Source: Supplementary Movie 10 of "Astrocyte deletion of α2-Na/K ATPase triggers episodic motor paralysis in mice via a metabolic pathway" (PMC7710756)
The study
The authors delete the ion pump α2-Na/K ATPase, whose gene is mutated in familial hemiplegic migraine, from astrocytes in mice (mGFAP-Cre, floxed pump gene), and examine brain activity, behaviour and metabolism.

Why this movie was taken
It is one of a numbered set (label sCSD6) from repeated 90-min imaging sessions of awake, head-fixed knockout mice, aged about P27 to P62, with no stimulus given. The dorsal cortex is viewed through a clear window over intact skull. Left: change in total haemoglobin (Tot. Hgb, µM), from reflected light. Middle: neuronal calcium (Neur. Ca, ΔF/F), from Thy1-GCaMP6f, corrected for blood signal. In both, red is positive, white zero and blue negative, relative to the recording's mean. Right: EEG from one right-hemisphere screw (V), drawn progressively. Playback is stated as 10x real time. The EEG axis is labelled ms, but its scale may not be true ms; no clock is printed. No spatial scale bar or image orientation is given.

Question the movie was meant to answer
Do haemoglobin and neuronal calcium change across the cortex without stimulation, where and when, and what does the EEG do meanwhile?

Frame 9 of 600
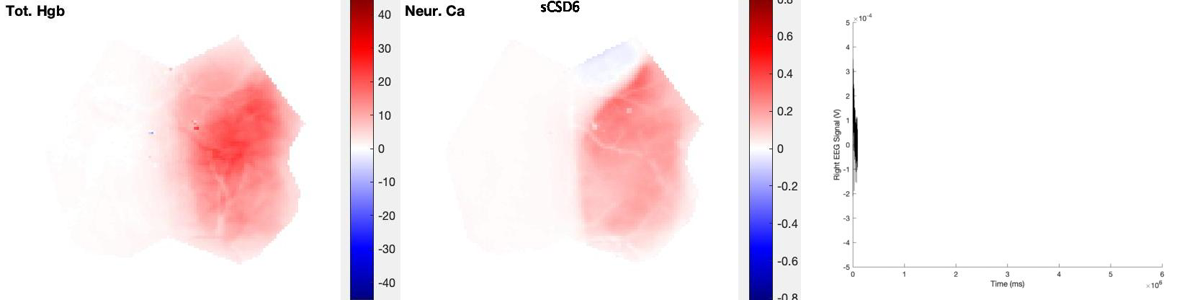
A wave of neuronal depolarization is already crossing one hemisphere of this awake mouse, probably a spreading depolarization. Thy1-GCaMP6f reports calcium mainly in excitatory projection neurons, and total haemoglobin reports local blood volume. Astrocytes normally use α2-Na/K ATPase to clear potassium released by firing neurons, and the sodium gradient it maintains drives glutamate uptake; mice with reduced α2 pump clear both more slowly (PMC4967947). Accumulating potassium and glutamate could let neurons depolarise together.

Calcium is about 0.1–0.2 above its recording mean over most of the affected hemisphere and nearer 0.25 just behind an oblique, sharp border. Beyond the border, a patch at one end stays slightly below its mean: neurons the wave has not yet invaded. The border has moved steadily into this patch since the first frame, which ordinary baseline activity would not do. The other hemisphere sits near zero.

Blood volume in the affected hemisphere is about 6–20 µM above its mean and falling from a higher start, most clearly laterally. Even the uninvaded patch is about 8 µM above, so part of this excess is probably baseline, set against a mean that later values could lower, with dilation behind the front added to it. The right-hemisphere EEG remains active, mostly within about ±0.1 mV after a start-up transient.

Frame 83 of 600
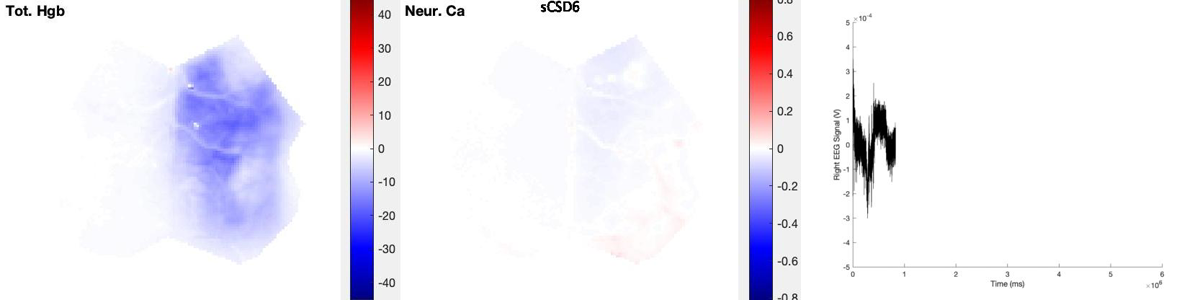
The spreading depolarization finishes crossing the hemisphere. Excitatory neurons in the last patch load with calcium to about 0.45 above the mean around frame 25, and up to 0.6 at the window's edge, while calcium behind them declines. The surge lasts roughly 33 frames at half height and reaches the mean by about frame 75. The other hemisphere shows no comparable rise, as expected for a wave travelling through contiguous grey matter, probably by diffusing potassium.

Vessels respond in two phases. As the patch loads with calcium, its blood volume rises from about 8 to nearly 11 µM above the mean, a brief local dilation. Depletion to about 10–15 µM below the mean then sweeps the hemisphere, first near the midline away from the patch, then medially toward it and laterally, and finally in the patch, probably by sequential constriction. A faint second calcium hump at the medial end away from the patch coincides with the steepest haemoglobin fall, so imperfect blood correction may explain it.

The EEG sinks, with peaks near −0.3 mV around frame 29, holds near +0.09 mV from about frame 43 to 64, then returns to zero. This sequence also accompanies the wave in two companion recordings, which makes drift or movement unlikely. Fast activity persists but narrows, from about 0.145 to 0.12 mV, consistent with partial depression of firing.

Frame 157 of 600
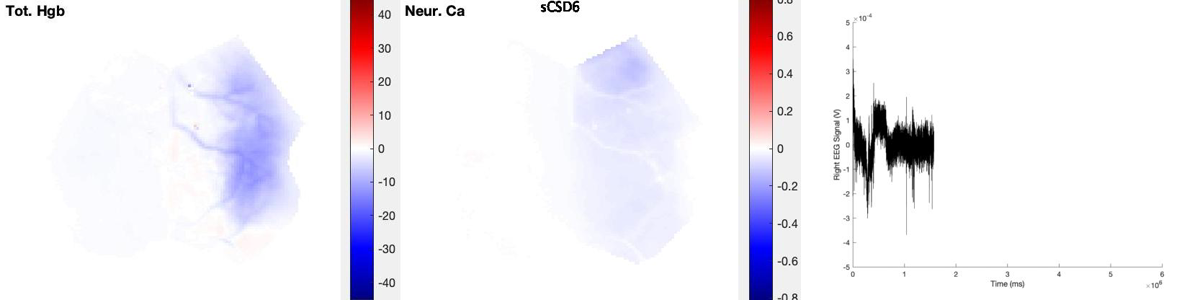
The vessels are now recovering from the low-blood-volume phase, and recovery, like the fall, begins near the midline. The deficit first deepens laterally, to about 15 µM below the mean around frame 109. Medial tissue then returns to about its mean, while lateral cortex stays roughly 7–12 µM below. Small vessels in the medial tissue have probably dilated again. The large surface vessels there, which earlier stood out as less depleted than the tissue, now remain slightly below it, so they seem to refill later.

Neuronal calcium settles slightly below its mean across the affected hemisphere, by about 0.03–0.05, and nearer 0.09 in the late-invaded patch. That patch was about 0.09 below its mean before the wave arrived, so there calcium has come back to its pre-wave level rather than dropped beneath it. The apparent deficit mostly reflects a mean inflated by the surge, and calcium alone gives no evidence of depressed firing.

The EEG holds near zero with no new slow shift. Its fast envelope, still narrow, starts to widen slightly, to about 0.13 mV, as fast activity in the cortex begins to return. Its brief deflections, one reaching about −0.37 mV, could be movement or discharges. No second calcium wave appears.

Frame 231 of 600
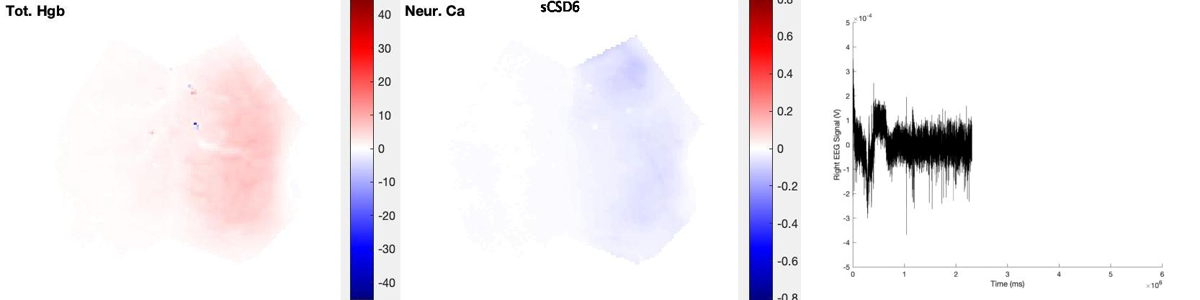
The vessels complete their recovery and pass the recording mean. The lateral deficit shrinks to two remnants, one in mid-lateral cortex and one in the late-invaded end where calcium is lowest. Both then refill, and blood volume across the hemisphere rises to about 2–7 µM above the mean, highest laterally. The large surface vessels lag the tissue by roughly 2 µM, which supports their later refilling. The opposite hemisphere drifts only slightly around zero, and small fluctuations begin to appear on both sides together.

Neuronal calcium does not follow: it stays about 0.04–0.05 below the mean, and about 0.08 in the late-invaded patch. Renewed excitation is therefore unlikely to drive the refilling. Constricted arterioles probably relax as potassium and vasoactive signals clear. The patch's blood volume, about 2 µM above the mean, remains well under the 8–9 µM it showed before the wave reached it, so this is probably a partial return toward its earlier state rather than true hyperaemia. Calcium's steadiness while haemoglobin reverses sign also argues that its offset is not mainly blood absorption.

The EEG has no new slow shift, and its fast envelope widens to about 0.145 mV, so fast activity continues to recover. No second depolarization is evident.

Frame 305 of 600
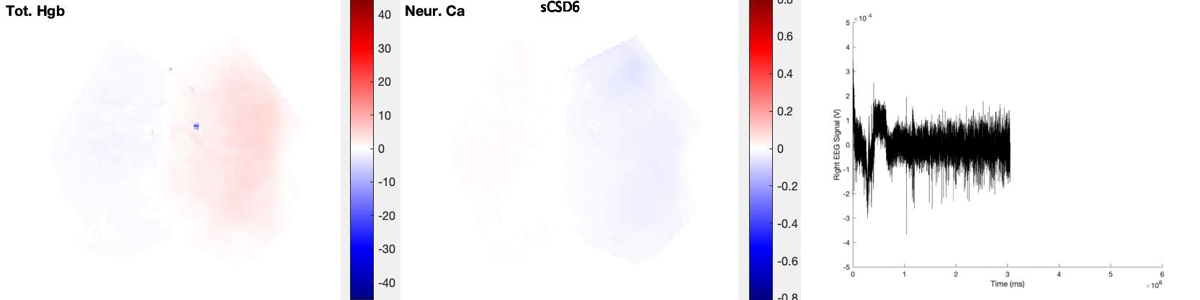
The affected hemisphere settles into a plateau. Its blood volume stays above the recording mean, easing from about 2–7 to roughly 1–5 µM, still highest laterally. The large surface vessels, earlier paler than the tissue, now blend into it, so they have probably refilled last. The late-invaded end is still several µM below its value before the wave reached it, which argues against hyperaemia, although vessels there may already have been dilated then. Small swings of a few µM now appear in both hemispheres together, around zero in the opposite one, as shared arousal or vasomotion would produce, so the affected vessels can again change tone with the rest of the cortex.

Neuronal calcium climbs slowly. In the affected hemisphere it moves from about 0.04 to 0.03 below the mean, and in the late-invaded patch from about 0.08 to 0.04 below. The patch has thus risen past its pre-wave level, so this is not simply depression lifting; slow change in resting calcium, activity or fluorescence could each contribute.

EEG fast activity keeps widening slightly, to about 0.16 mV, consistent with continuing recovery from depression, though arousal or movement could add to it. With no slow shift and no calcium surge, nothing suggests a second depolarization.

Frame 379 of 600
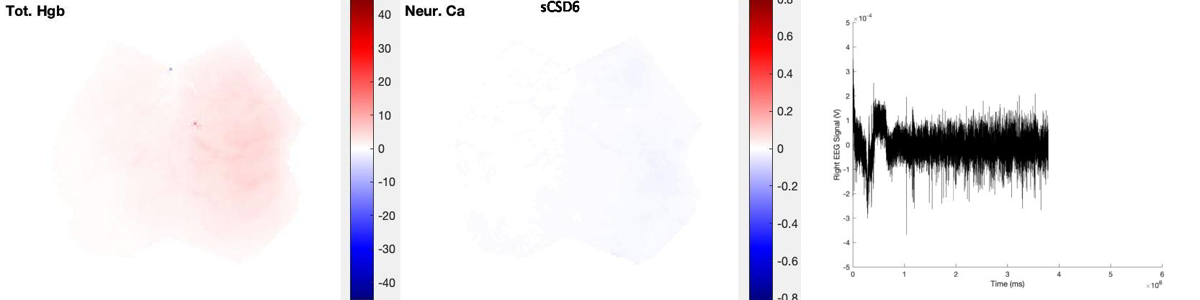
The two hemispheres continue to share vascular fluctuations, now with larger swings. Blood volume rises and falls on both sides together, dipping mid-interval and ending about 1 µM above the mean in the opposite hemisphere and 2–5 µM in the affected one. Such bilateral swings are typical of spontaneous vasomotion or arousal in awake mice, probably through shared neuromodulatory or systemic drive. The gap between sides narrows to a few µM. The large surface vessels, last to refill, now match the surrounding tissue.

Calcium in excitatory neurons keeps drifting upward: the offset shrinks from about 0.03 to 0.01 below the mean, and the deeper patch at one end nearly merges with its surroundings. Because that patch is already above its pre-wave level, waning depression alone does not explain the climb; altered calcium handling, activity or fluorescence drift are possible. A slight calcium dip in the opposite hemisphere when haemoglobin rises could be imperfect blood correction.

The EEG stays near zero with brief deflections and one short narrowing, probably a change of state. No second depolarization appears.

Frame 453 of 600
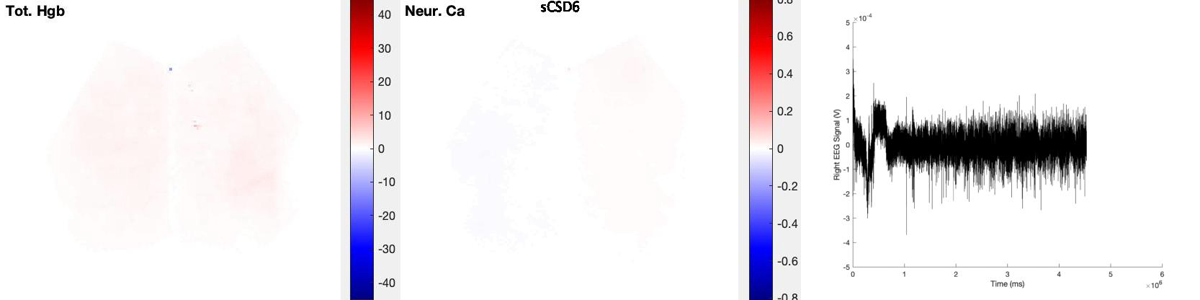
The two hemispheres now nearly match in blood volume, so the affected vessels have lost their post-event offset. Both sides still swing together by a few µM, dipping, rising, dipping again and ending about 1.4 µM above the mean, with only a mid-lateral patch of the affected cortex slightly above 2. Shared vasomotion or arousal would explain this. The slow decline of the affected side toward its neighbour gives little sign of lasting hyperaemia.

Calcium in the affected hemisphere continues its slow climb, from about 0.01 below the mean, through zero near frame 413, to 0.01–0.02 above. The late-invaded patch is now about 0.1 above the level it held before the wave reached it, so the climb has gone beyond a simple return. It follows the slow decline in blood volume, but during fast haemoglobin swings calcium changes only slightly, so blood absorption alone is an unlikely cause; slow changes in calcium handling, activity or fluorescence remain possible. Opposite-hemisphere calcium dips faintly as haemoglobin rises, again suggesting imperfect correction.

The EEG remains near zero with a steady fast envelope, and no second depolarization appears.

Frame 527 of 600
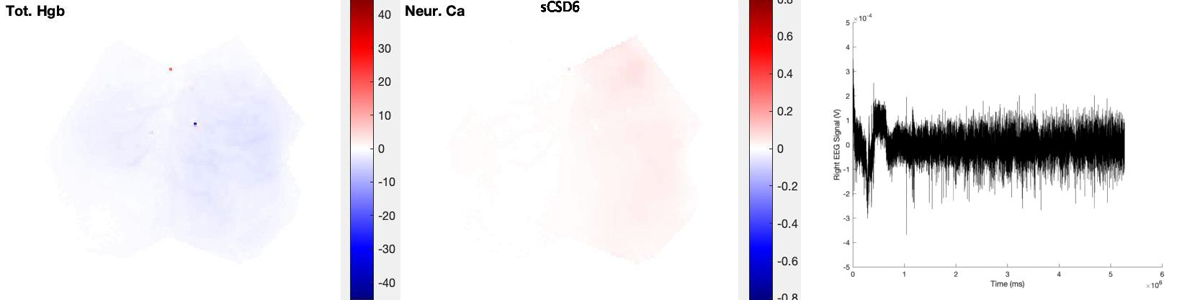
Vessels on both sides lose blood volume together: after a brief patchy pause near zero, haemoglobin slides to about 1 µM below its mean in the opposite hemisphere and 1–3 µM below in the affected one. The bilateral fall again suggests shared arousal or systemic control of tone. The side difference has reversed slightly. The late-invaded end now lies about 10 µM below the blood volume it had before the wave reached it, so constriction relative to the pre-wave state is possible, although that earlier value may have included dilation ahead of the front.

Neuronal calcium in the affected hemisphere keeps climbing, from 0.01–0.02 to about 0.03 above the mean, and to 0.05 in the late-invaded patch. Its gradual, one-sided rise could reflect altered activity or calcium handling, or fluorescence drift. Fast haemoglobin swings shift calcium by only a few thousandths per µM, so falling blood absorption can account for only part of it.

The EEG keeps its fast envelope near zero. With no slow shift or travelling calcium front, this is not a second depolarization.

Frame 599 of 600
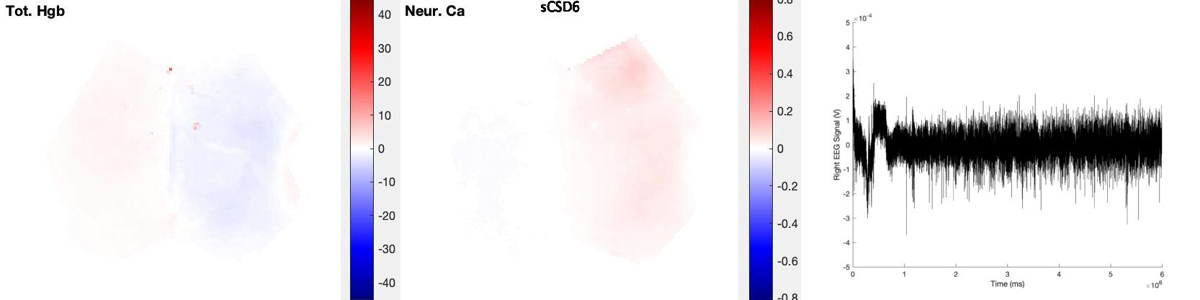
The affected cortex ends the recording with slightly less blood volume than its neighbour. Vessels on both sides still swing together, rising, falling and rising again, so shared arousal or systemic drive persists. The opposite hemisphere finishes about 1 µM above its mean, while the affected one dips to roughly 3 below, nearer 4–5 laterally, and recovers to about 1–2 below. The near-match noted earlier was therefore a crossing point. The gap is only 2–3 µM, within the range of the spontaneous swings, and smallest in the late-invaded end. Persistent constriction is possible, since other work describes vessels staying narrowed for about an hour after spreading depression (PMC7416967), but this small difference does not establish it.

Excitatory neurons in this hemisphere show a further slow calcium rise to about 0.04 above the mean, and 0.07 in the late-invaded patch, without a front. Altered activity or calcium handling, or fluorescence drift, could explain it, and low blood absorption may add slightly.

The EEG shows two brief negative deflections near −0.3 mV but no slow shift, and its fast envelope, about 0.17 mV, is the widest of the recording. Only the opening depolarization is evident.

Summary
In these cortices, astrocytes lack α2-Na/K ATPase, so they probably clear potassium and glutamate poorly when neurons fire. This can favour spreading depolarization, though the movie shows neither substance. With no clock printed, times are frame numbers; the authors' speed plots for these events span 600 s, so one frame is probably about 1 s.

A wave was already crossing one hemisphere in the first frames: neuronal calcium was about 0.1–0.25 above the mean behind a moving border, with one uninvaded patch at an end. The patch peaked near 0.45 around frame 25 and returned to the mean by about 75, while its blood volume briefly rose. Blood volume then fell 10–15 µM below the mean, beginning near the midline. By frame 157 medial tissue had refilled while lateral cortex and surface vessels lagged. Blood volume passed the mean by about frame 190, plateaued at 2–7 µM above, matched the other side near 453 and ended 1–2 µM below the mean at 599. Calcium, 0.03–0.09 below the mean at 157, crossed zero near 413 and finished 0.04–0.07 above. The opposite hemisphere showed only small fluctuations.

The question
Yes, both signals change without stimulation, in a large one-sided wave: calcium enters the remaining patch within about 20 frames, vascular depletion follows, and slow recovery gives way to shared bilateral fluctuations. The EEG sinks, with peaks near −0.3 mV around frame 29, holds near +0.09 mV from about 43 to 64, then stays near zero. Its fast envelope narrows to about 0.12 mV, then widens gradually to 0.17 mV, so fast activity is partly depressed and recovers. Two companion recordings show the same shift and narrowing with the wave, so drift or movement is an unlikely explanation.

Onset and origin lie before this recording. In those companions, with the same window outline, the wave starts at the lateral edge far from the patch and ends in the patch; an origin there is likely here too. No control shows that pump loss caused it.

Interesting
Late-invaded cortex swings most, but its calcium after the wave (about 0.09 below the mean) equals its value before invasion. The apparent deficit is therefore not evidence of depression; the later climb above that level is the unusual feature. A companion recording shows slow one-sided calcium decline before its wave, so such drifts are not specific to recovery. Fairly sure of the pattern, unsure of cause; test with unit recordings and a calcium-insensitive fluorophore.

Blood volume over the patch is already 8–9 µM above its mean before invasion. A companion recording shows the whole affected hemisphere 5–10 µM above its mean before its wave begins, so this is probably baseline rather than dilation ahead of the front, and the later plateau is probably not hyperaemia. Moderate confidence; test with longer pre-event recordings and two-photon arteriole imaging.

Vessels recover unevenly: medial tissue refills while lateral cortex and surface vessels stay depleted (157). Vessel types may differ in constriction. The final gap of 2–3 µM between sides is small and absent at the end of one companion recording, so a lasting side difference is unproven; a lasting fall from the pre-wave level is better supported. Test with vessel diameters, flow imaging, longer recordings and control mice with induced depolarization.

